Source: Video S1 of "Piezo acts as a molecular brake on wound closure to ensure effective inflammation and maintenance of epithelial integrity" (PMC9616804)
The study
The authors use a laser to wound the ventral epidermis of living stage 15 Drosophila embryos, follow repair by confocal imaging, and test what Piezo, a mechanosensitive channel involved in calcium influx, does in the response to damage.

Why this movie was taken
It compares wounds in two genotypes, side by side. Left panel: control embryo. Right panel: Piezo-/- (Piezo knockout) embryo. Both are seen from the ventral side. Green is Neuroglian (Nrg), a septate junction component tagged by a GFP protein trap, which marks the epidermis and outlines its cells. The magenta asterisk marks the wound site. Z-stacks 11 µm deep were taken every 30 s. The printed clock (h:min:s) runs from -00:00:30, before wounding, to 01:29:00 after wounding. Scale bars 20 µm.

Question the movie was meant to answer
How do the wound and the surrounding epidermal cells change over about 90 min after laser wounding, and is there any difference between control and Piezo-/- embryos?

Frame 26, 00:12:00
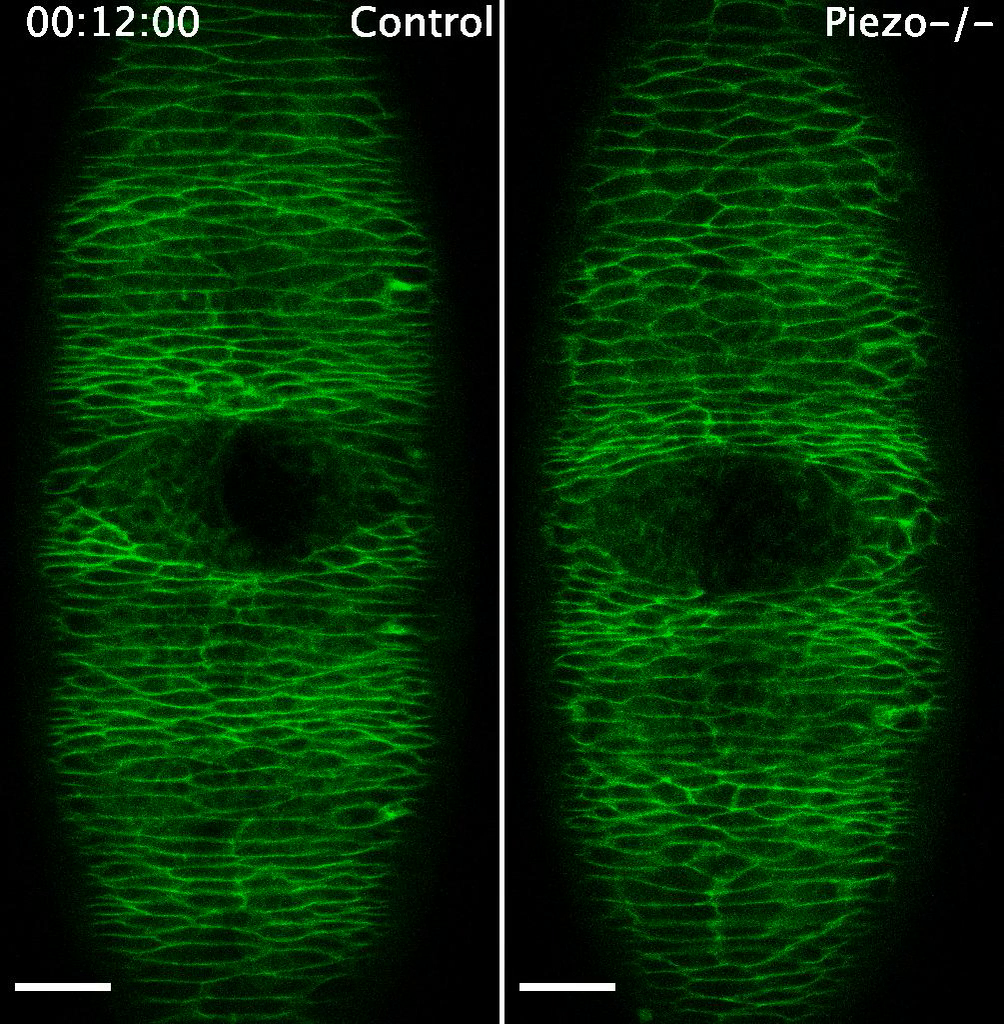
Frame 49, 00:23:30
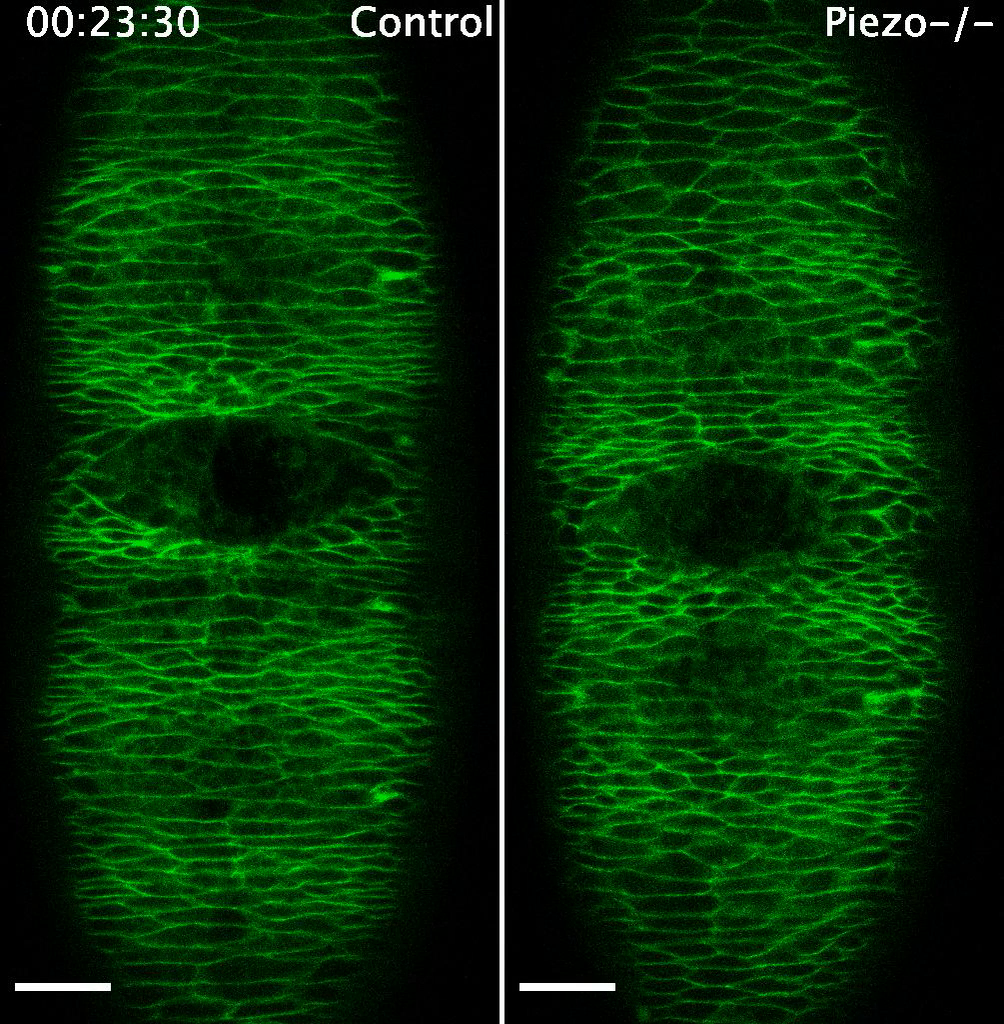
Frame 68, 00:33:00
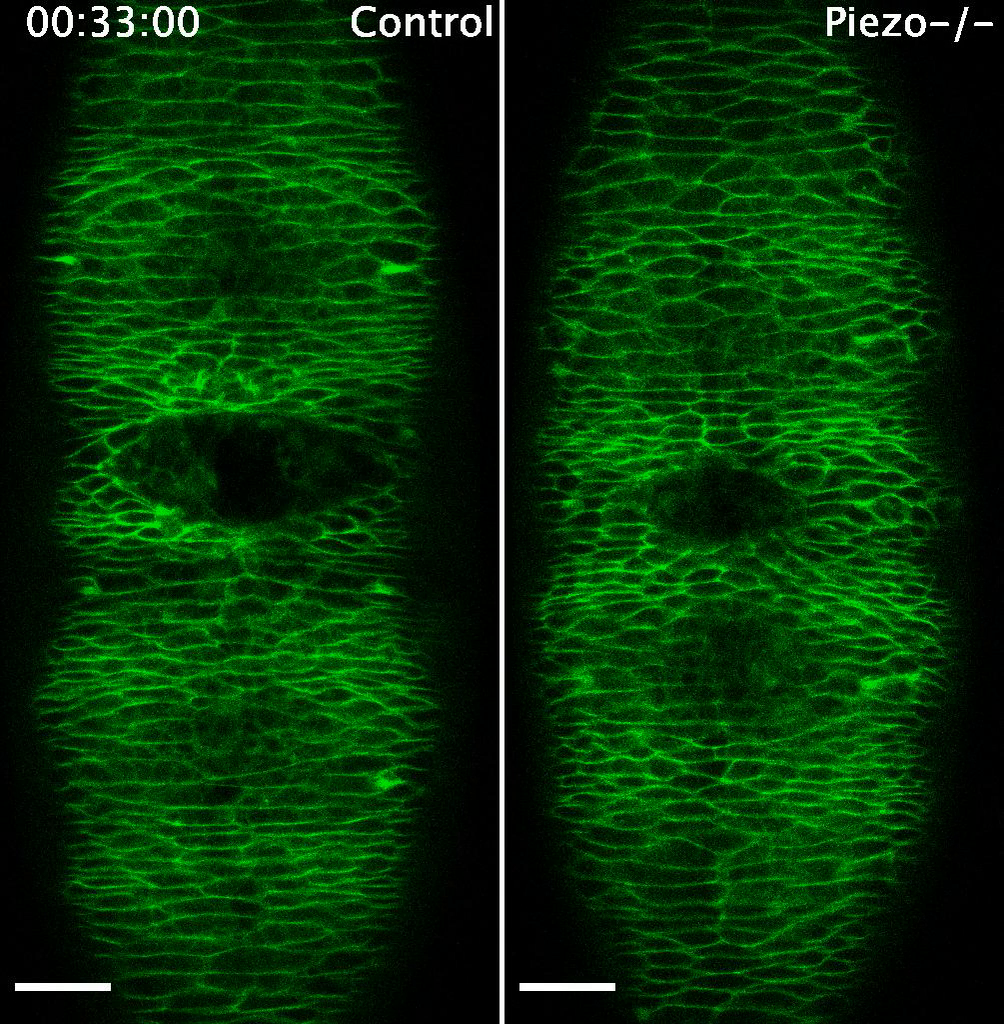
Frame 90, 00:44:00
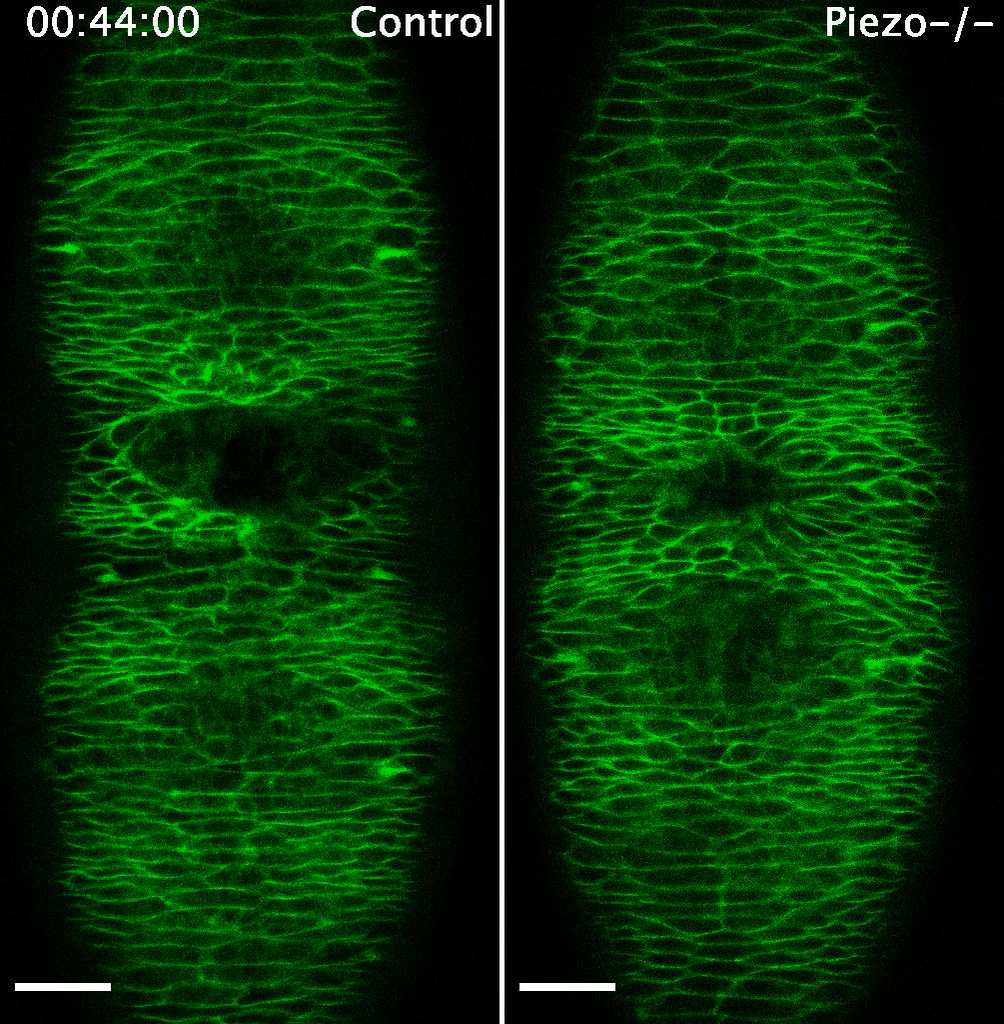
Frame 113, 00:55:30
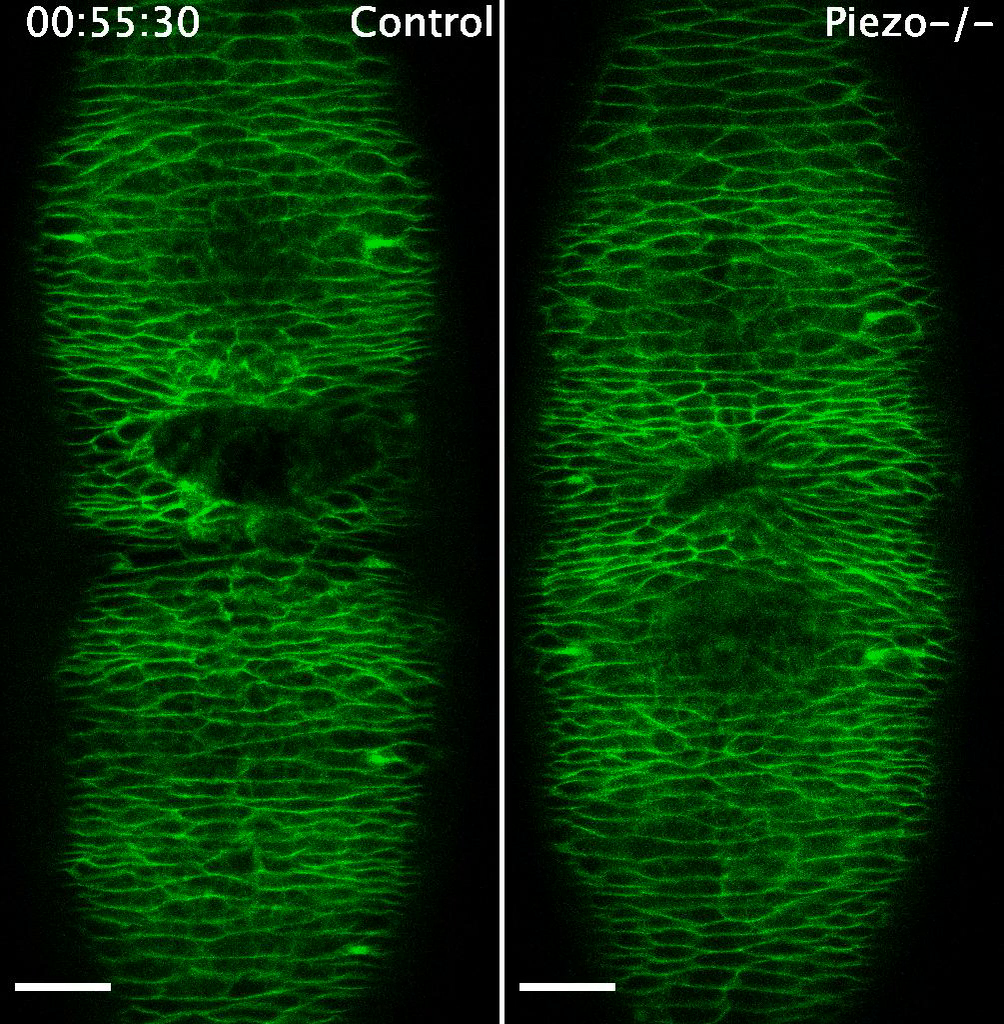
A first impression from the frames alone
A furrow deepens behind the control wound during slow closure and partly fills in before the fast phase. In the frames, a transverse dark cleft forms one fold behind the control wound, grows clearest at about 40-70 min, and the body outline pinches there. No comparable pinch appears behind the mutant wound or at other control segment boundaries. From about 76 min, long borders reappear across the cleft on the fast-closing flank, shortly before closure speeds up at about 81 min. Segmental grooves are known in this epidermis. Inference: the posterior sheet may have buckled, so rim pull went into a fold instead of bringing tissue to the hole. Its unfolding could then release material for late closure. Note 6 treats it as a groove possibly deepened by pull, but not as a competing sink for tissue or as linked in time to the fast phase.

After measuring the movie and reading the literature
Groove deepens behind control fly embryo wounds
In one control fly embryo the body groove just behind a healing wound darkens and pinches strongly, but it refills on one side only and not clearly before the wound speeds up, and a second control deepens its groove late without refilling, so the groove does not look like a store of tissue released to close the hole.

What cannot be tested comes first: the movie is flat, so fold depth is inferred from darkness; there is no unwounded time-lapse and no cutting experiment. Claims below cover four embryos at most.

The cleft is real as an image feature. Behind the S1 control wound a transverse band darkens and the outline is notched. Its left index doubles from 0.35 to 0.74 by frame 105. The strip spanning it shortens by roughly a quarter to a third on both sides, while the nearest posterior strips of three other embryos lengthen. This strong form occurs in 1 of 4 embryos.

The story of a store of tissue does not hold up. Filling is one-sided: the right remains near 0.6. During it the embryo rolls, with texture moving 62, 44 and 17 px at left, midline and right. Following the tissue sideways does not abolish the left decline, so roll is a contributor only. Closure rate climbs from about 12 to 23 um2/min between frames 114 and 132, when fixed-column depth is still about 0.7; the clear fall follows frame 156. In tissue-following columns decline and speed-up coincide. After frame 147 the strip regains at most about 1 um. The second control seals its wound while its groove is still deepening.

How special is the groove? By one rule applied to all embryos, 4 of 4 control sides reach an index of 0.5 and 0 of 4 Piezo-loss sides do. The two controls differ in time: S1 peaks at mid-movie, S2 rises late. The next groove back deepens on a similar timetable in S1 control, but not clearly in the other three embryos. This goes against a purely age-related account that I favoured at first. Compression does not explain both controls either, since the S2 control strip lengthens. Two embryos per condition, of uncertain exact age, do not establish a genotype effect.

The paper does not discuss the groove in the text searched; its Fig. 1A shows the band, unmarked. Fig. 3H shows no comparable sharp cleft, though the crop is tight, and Figs 2, 4 and S1-S4 do not address it. The nearest work describes widening and intercalation of cells in front of and behind such wounds, and grooves at segment borders are known.

My conclusion: a known kind of groove, unusually deep beside one control wound, probably exaggerated locally; not shown to take up or release tissue for closure.

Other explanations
1. Fold stores pull, then unfolds to feed late closure (reader's idea), about 7%. For: S1 strip shortens 17-25 px (3.5-5 um); fall in tissue-following columns overlaps the speed-up. Against: after frame 147 the strip regains only 2-5 px (0.4-1 um); right never fills; the tissue behind moves 118 px forward, near the mutant's 106 px (x=L; both include drift); S2 control closes its wound while its groove still deepens.
2. Mainly imaging (roll, curvature, stack limit, vignetting), about 18%. For: large roll, dim right flank. Against: shortening and darkening begin before the main roll.
3. Ordinary age-related groove with no wound effect, about 15%. For: in S1 control the next boundary deepens on a similar timetable (2 of 2 sides). Against: 0 of 3 other embryos show that shared timetable clearly, and the S1 wound-side groove is much deeper. Age differences between embryos could still produce this.

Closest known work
Nearest: PMC3994776 (opened at search words): Drosophila embryo ventral laser wounds; anterior-posterior cells widen and intercalate as they are drawn to the wound. Same tissue and wound; no fold in the passages read. Left as new: a deepening groove behind control wounds, with strip shortening in one embryo. PMC8918137 (opened at search words): segmental and parasegmental grooves in Drosophila; no wounds. PMC5964650 (search result only): parasegment grooves with actomyosin enrichment; earlier stage, no wounds. PMC9616804 (opened): same embryo, groove not discussed.

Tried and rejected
First silhouette hit panel borders, redone. Automatic wound segmentation leaked into dark flanks, replaced by a hand-bounded version. Lagged correlations of rate and groove index gave strong values of both signs; two smooth trends in one embryo, not used. No isolated splice found in the control panel. Scripts that failed: missing library and image-size error after the indices printed, redone. My first draft leaned on ageing shared with the next groove and said the second control did not deepen; the same-rule comparison went against both, so they were narrowed. Searches for wound-induced folding found no match.

